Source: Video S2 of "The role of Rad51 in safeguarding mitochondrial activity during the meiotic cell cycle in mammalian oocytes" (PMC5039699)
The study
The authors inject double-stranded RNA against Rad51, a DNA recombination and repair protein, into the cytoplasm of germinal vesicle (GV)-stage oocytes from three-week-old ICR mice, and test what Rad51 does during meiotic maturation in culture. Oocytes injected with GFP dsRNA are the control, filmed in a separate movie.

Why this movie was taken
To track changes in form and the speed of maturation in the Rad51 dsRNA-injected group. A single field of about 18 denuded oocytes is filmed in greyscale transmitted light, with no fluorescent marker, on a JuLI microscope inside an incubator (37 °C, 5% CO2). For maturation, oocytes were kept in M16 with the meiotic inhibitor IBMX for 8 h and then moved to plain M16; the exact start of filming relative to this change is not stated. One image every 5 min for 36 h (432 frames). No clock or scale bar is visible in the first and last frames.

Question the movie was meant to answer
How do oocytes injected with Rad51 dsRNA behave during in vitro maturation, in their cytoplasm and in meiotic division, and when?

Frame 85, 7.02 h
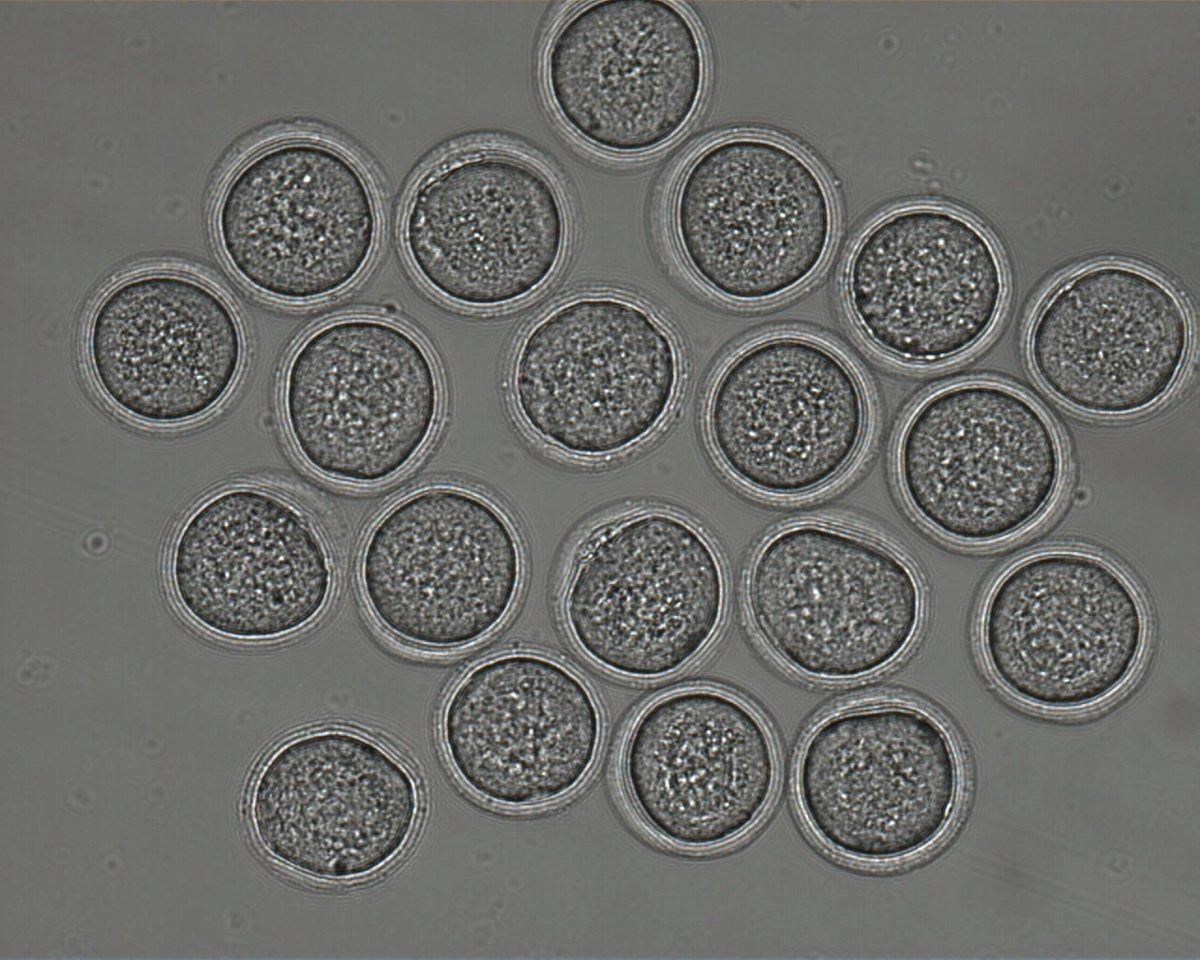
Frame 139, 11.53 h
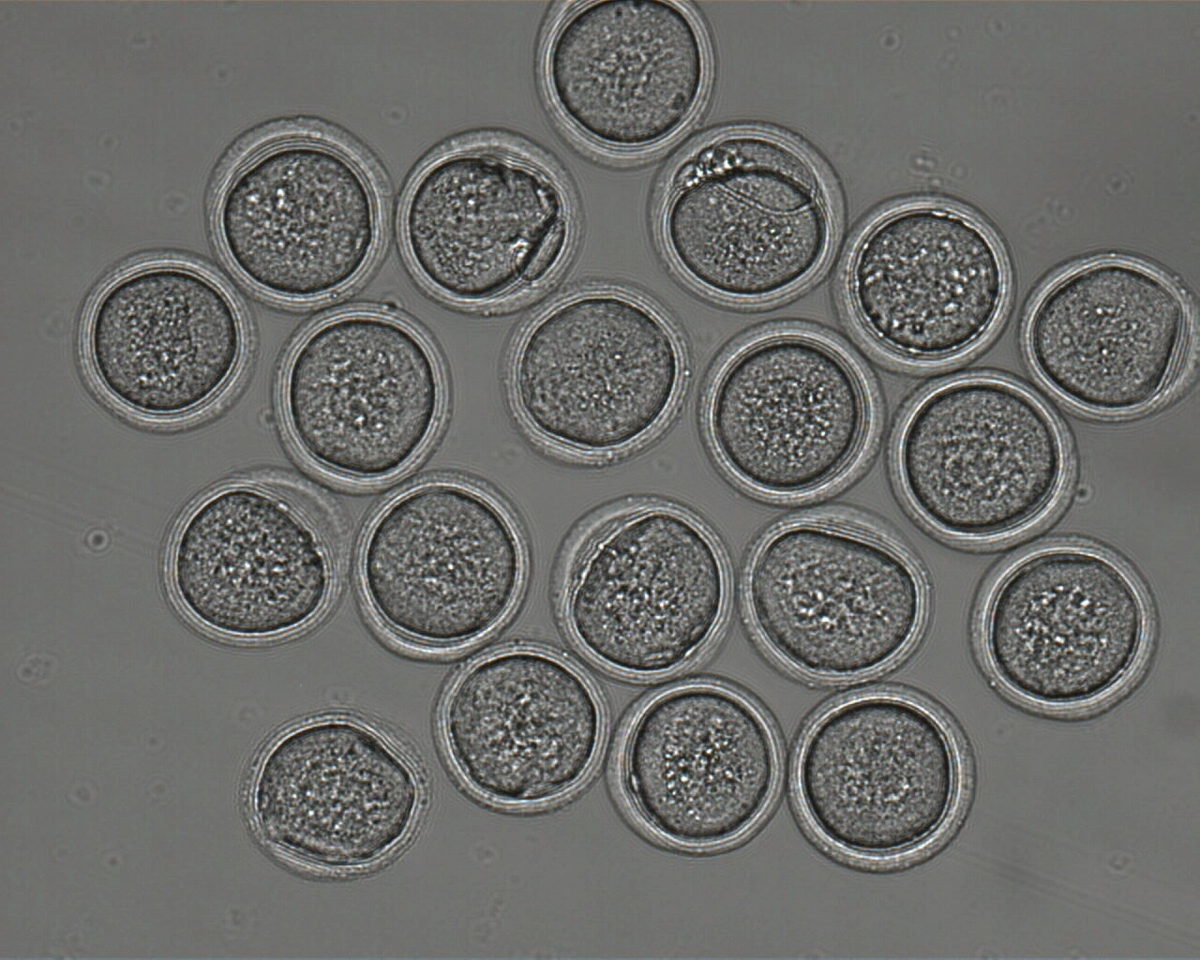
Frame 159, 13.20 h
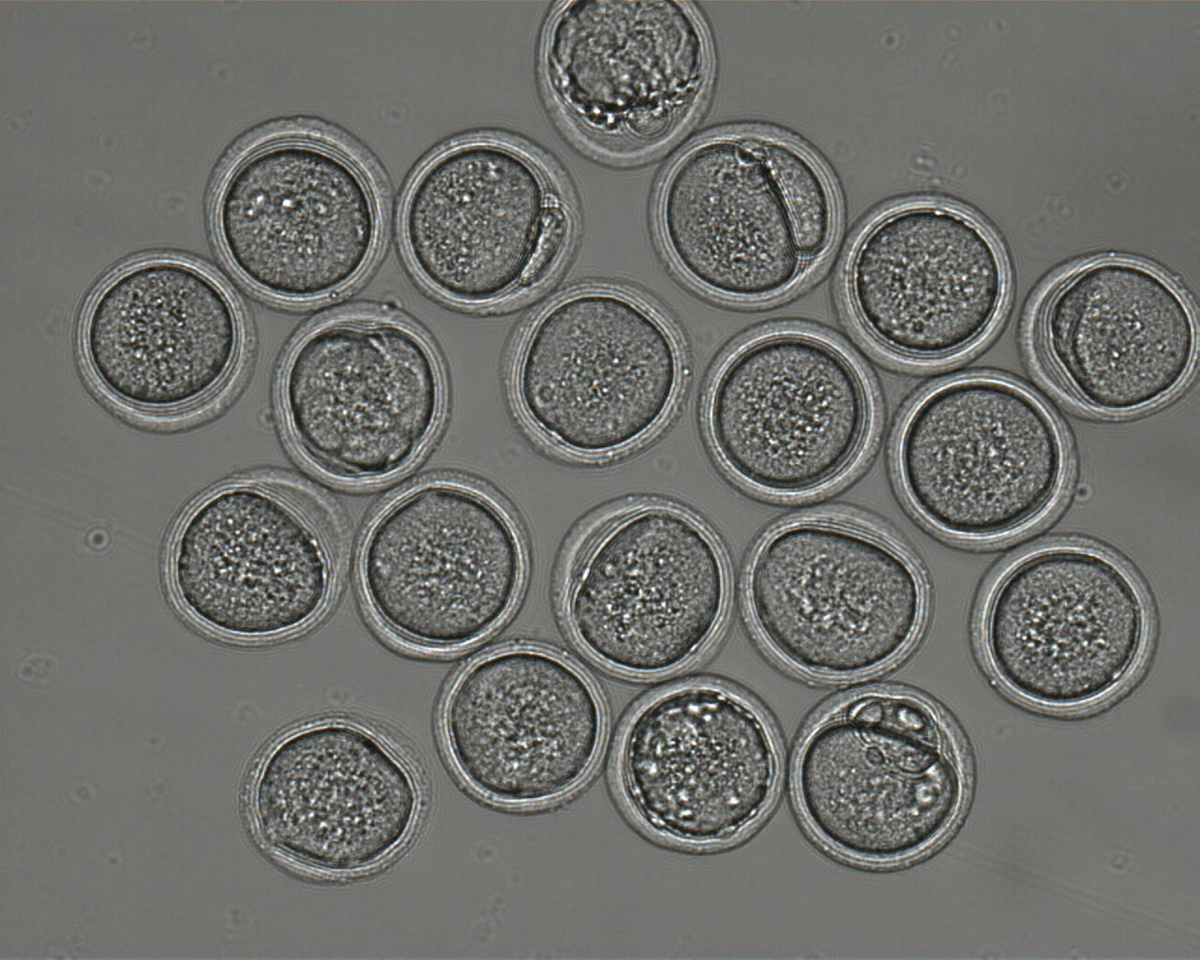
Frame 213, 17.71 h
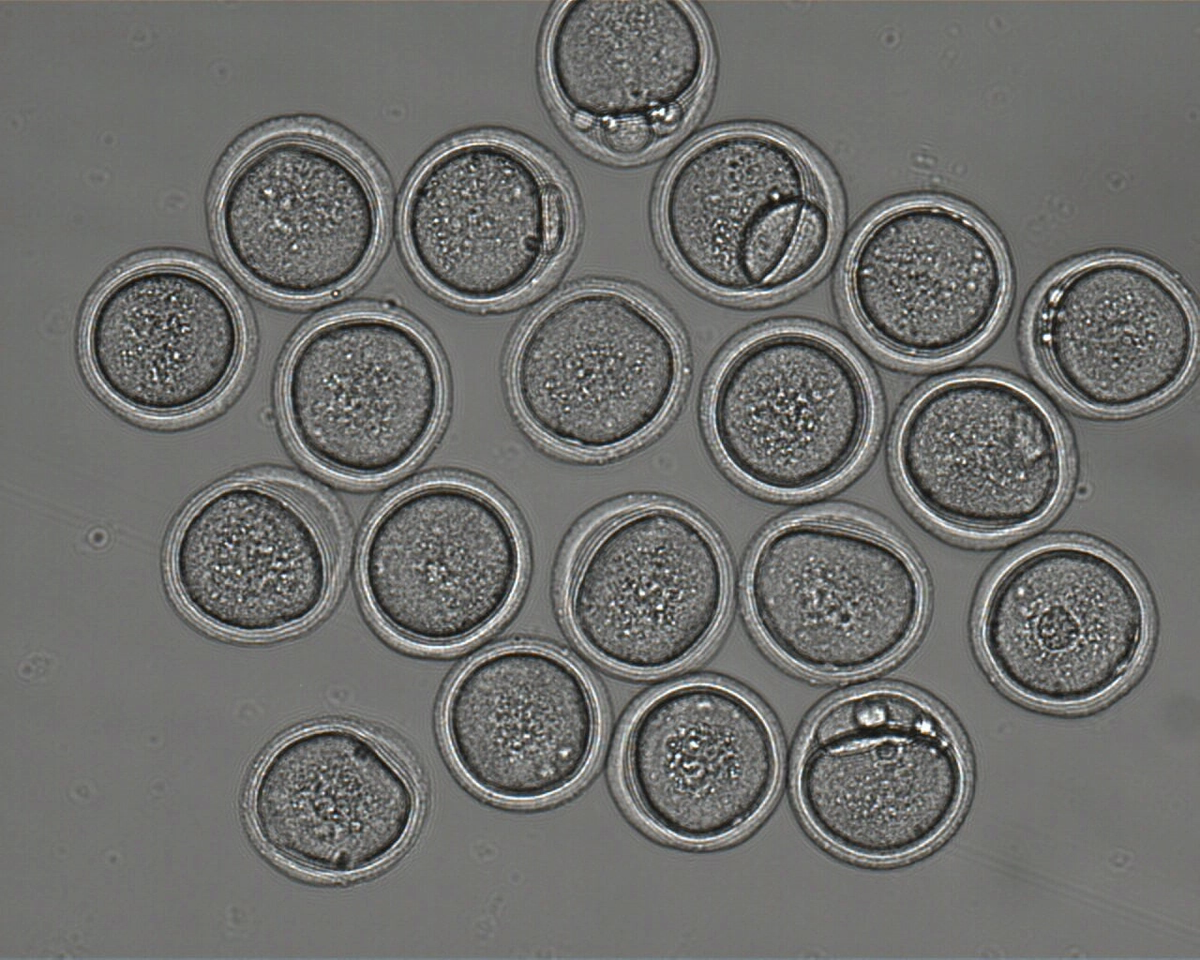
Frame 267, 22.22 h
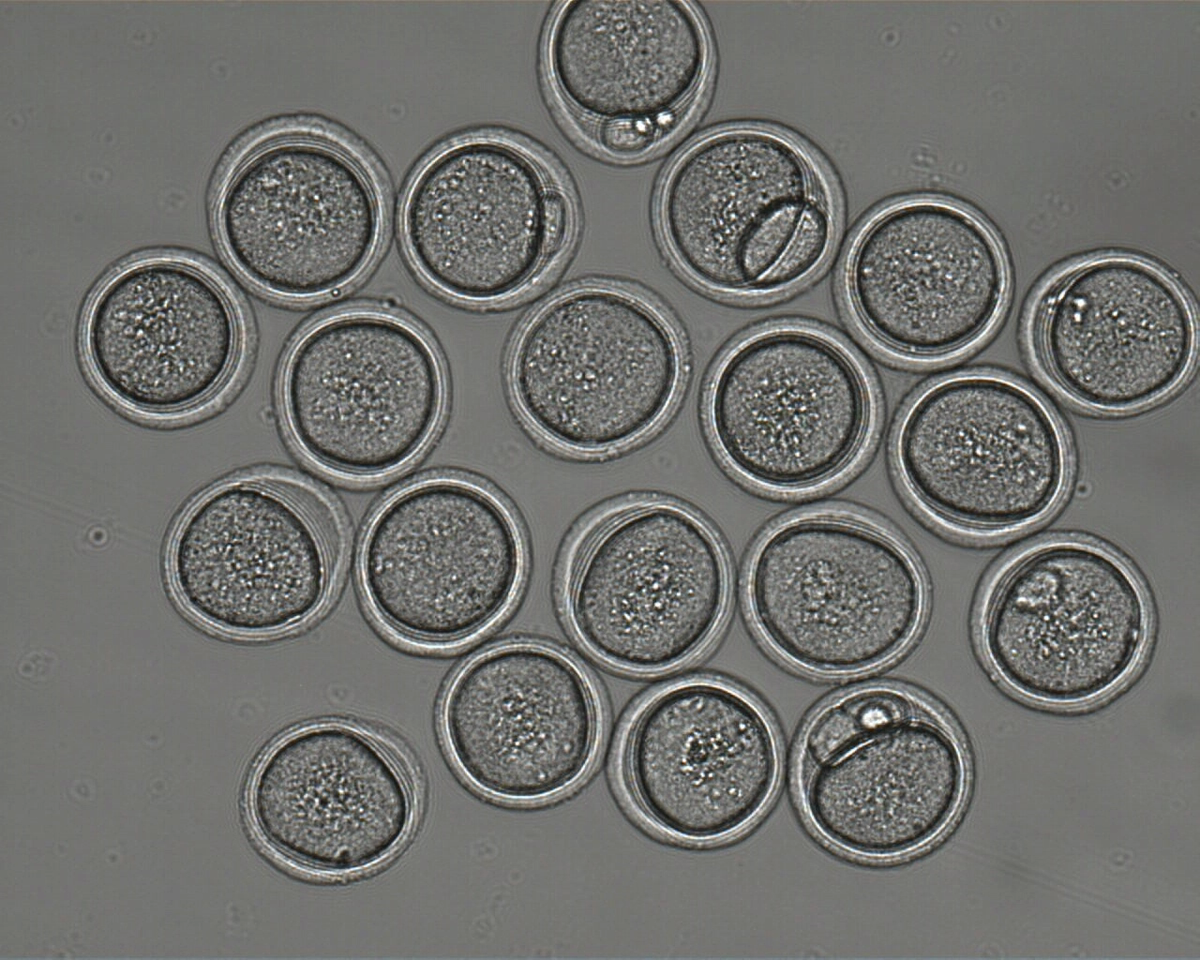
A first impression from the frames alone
Late whole-surface blebbing that fully reverses, in place of a single furrow. Frames: each of these oocytes folds or blebs, often over the whole surface, and regains a smooth outline within about an hour or two; none lyses. Onsets run from about 9.6 to 15.5 h. Most keep no lasting product. Established: in mouse meiosis I, contractility is normally confined to the cortex over the spindle. Inference: anaphase-like actomyosin activation occurs late and is not focused at one site, then switches off normally, so the defect may lie in placing contraction rather than in starting or ending it. The GFP dsRNA control, as described in the notes, stays mostly smooth.

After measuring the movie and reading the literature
Treated eggs bleb late, then mostly smooth over
In one film, 14 of 20 Rad51 dsRNA-injected mouse eggs ruffled, blebbed or briefly folded about four to five hours later than eggs in the control film budded off a polar body, and nine of the 14 then became smooth again with no large bud; why is untested.

What cannot be tested comes first. The film has no DNA, spindle, myosin or CDK1 marker, there is one film per group, and no rescue. Cause and mechanism are therefore untested.

What is seen: when a mouse oocyte leaves metaphase I it normally pinches off one small polar body. In the control film 23 of 25 oocytes do this, with a local bud starting at 6.8-10.9 h (median 8.4 h). In the Rad51 dsRNA film 14 of 20 have a main episode of surface movement, but at 9.5-15.5 h (median 13.0 h). Germinal vesicles fade early in the oocytes sampled from both films, so filming offset is an unlikely cause of the lag. Episodes last about as long, 90 against 95 min, though control values include cell motion.

Form differs. By eye, not blind, ten of 14 bleb over most of the visible surface, three regionally, and #8 only forms a brief two-sided indentation; none of 25 controls blebs all over. Measurements support this only partly. Texture reaches half the sectors in 7/14 against 3/23, and just five of my ten whole-surface cells pass; a second metric does not discriminate, at 12/14 against 16/23. Nine of 14 return to a smooth outline without a large product; #3 and #18 keep large lobes, and #0, #2 and #5 made smaller products. The episode is not always single: #3 has a second activity peak and #15 roughens again and swells; #14 also swells. Drift, repeated frames and shrinkage do not explain the blebbing.

The observation stands, narrowed. The first reader's mechanism, anaphase-like contraction that is misplaced, is my best explanation at about 55%, but the film cannot tell. The time window and graded outcomes favour it. The paper's Fig. 3 shows collapsed spindles, which fits a lost cue, but in MI-scored cells without anaphase, and one such spindle lies near the cortex. Blebbing of energy-poor cells (about 30%) or a batch difference remain open.

The authors saw the event: their legend reports 'cytoplasmic fragmentation' near the time of extrusion and incomplete cytokinesis. The nearest other paper opened reports blebbing mouse oocytes without clear spindles in simulated microgravity; transient protrusions after spindle removal and cortex-wide ingression in C. elegans are related. What is left as new is small: the timing, the lag and the recovery of nine of 14 oocytes in one film. Live DNA and cyclin B imaging with repeat controls would decide.

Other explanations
1. Blebbing of weakened cells (low ATP, DNA damage, injection or culture stress) without meiotic exit, about 30%. For: the paper reports ATP at about 60% of control and lower membrane potential; #14 and #15 swell late; #15 roughens twice. Against: mostly one main episode, return to a smooth outline, and outlines kept for about 20 h more in most.

2. Batch, culture or focus difference instead of Rad51 loss, about 30% as the cause of the difference between films (this overlaps both 1 and the best explanation). For: one film each, different optical appearance and perivitelline space, no rescue. Against: early GV fading in both, similar late radii.

3. Osmotic shrinkage or a shared trigger, about 5%. Against: median fitted radius 73-75.5 px over frames 20-432 (control 73-76); onsets spread over 6 h.

4. Imaging artefact, under 2%. Against: smooth neighbours in the same frames, no repeated frames.

5. Permanent fragmentation, as the legend's wording suggests, about 5% as a description of the whole group. For: #0, #2, #3, #5, #18 keep or make pieces. Against: the other nine do not keep large pieces.

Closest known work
PMC3135614 (opened, passages), nearest: mouse oocytes in simulated microgravity; 12.96% show blebs around the oocyte, concentrated chromosomes near the membrane and no obvious spindle. Same look; differs in cause and in scoring after 16 h culture, with no onset, duration or recovery in the passages read. Left as new here: time course, lag behind the control film, and recovery in 9/14, in one Rad51 dsRNA film.

PMC5039699 (opened): source; reports fragmentation near the time of extrusion and failed cytokinesis.

PMC6168559 (opened, passages): mouse MI; sustained protrusion needs Cdk1 inactivation and a spindle; with nocodazole 3/16 made small transient protrusions that receded. Local, not whole-surface.

PMC3179692 (opened, passages): mouse MII eggs; myosin-driven cap protrusion; furrowing depends on spindle-midzone distance.

PMC7571700 (opened, passages): C. elegans CLS-2 loss; excess ingression over the whole cortex and failed extrusion.

PMC5636809 (opened, passages): starfish contraction waves released by Cdk1 loss, not dependent on microtubules.

PMC3747264 (opened, passages): same laboratory and microscope, Txnip RNAi; granules and slow streaming, no blebbing in passages read.

PMC3878103 (opened, passages): MKlp2 inhibitor; failed extrusion, no blebbing found by keyword.

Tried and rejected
Registered frame-difference by sector as a measure of spread: does not discriminate (12/14 against 16/23 reach half the sectors). Texture metric: kept with caveats (7/14 against 3/23; only 5 of 10 by-eye whole-surface cells pass; #14 and #19 under-read). 'All 14 bleb over the whole surface': rejected, 10 by eye and fewer by metric. 'Strictly one pulse': narrowed because of #3 and #15. #19's early spikes as blebbing: rejected from sampled frames. Shrinkage before blebbing: no trend. 'Most keep no lasting product': kept, 9/14. Searches for Aurora/centralspindlin disruption and for Rad51 inhibition gave no closer title or abstract. Not run: blind scoring, cell-by-cell GVBD timing, equivalence test of duration.

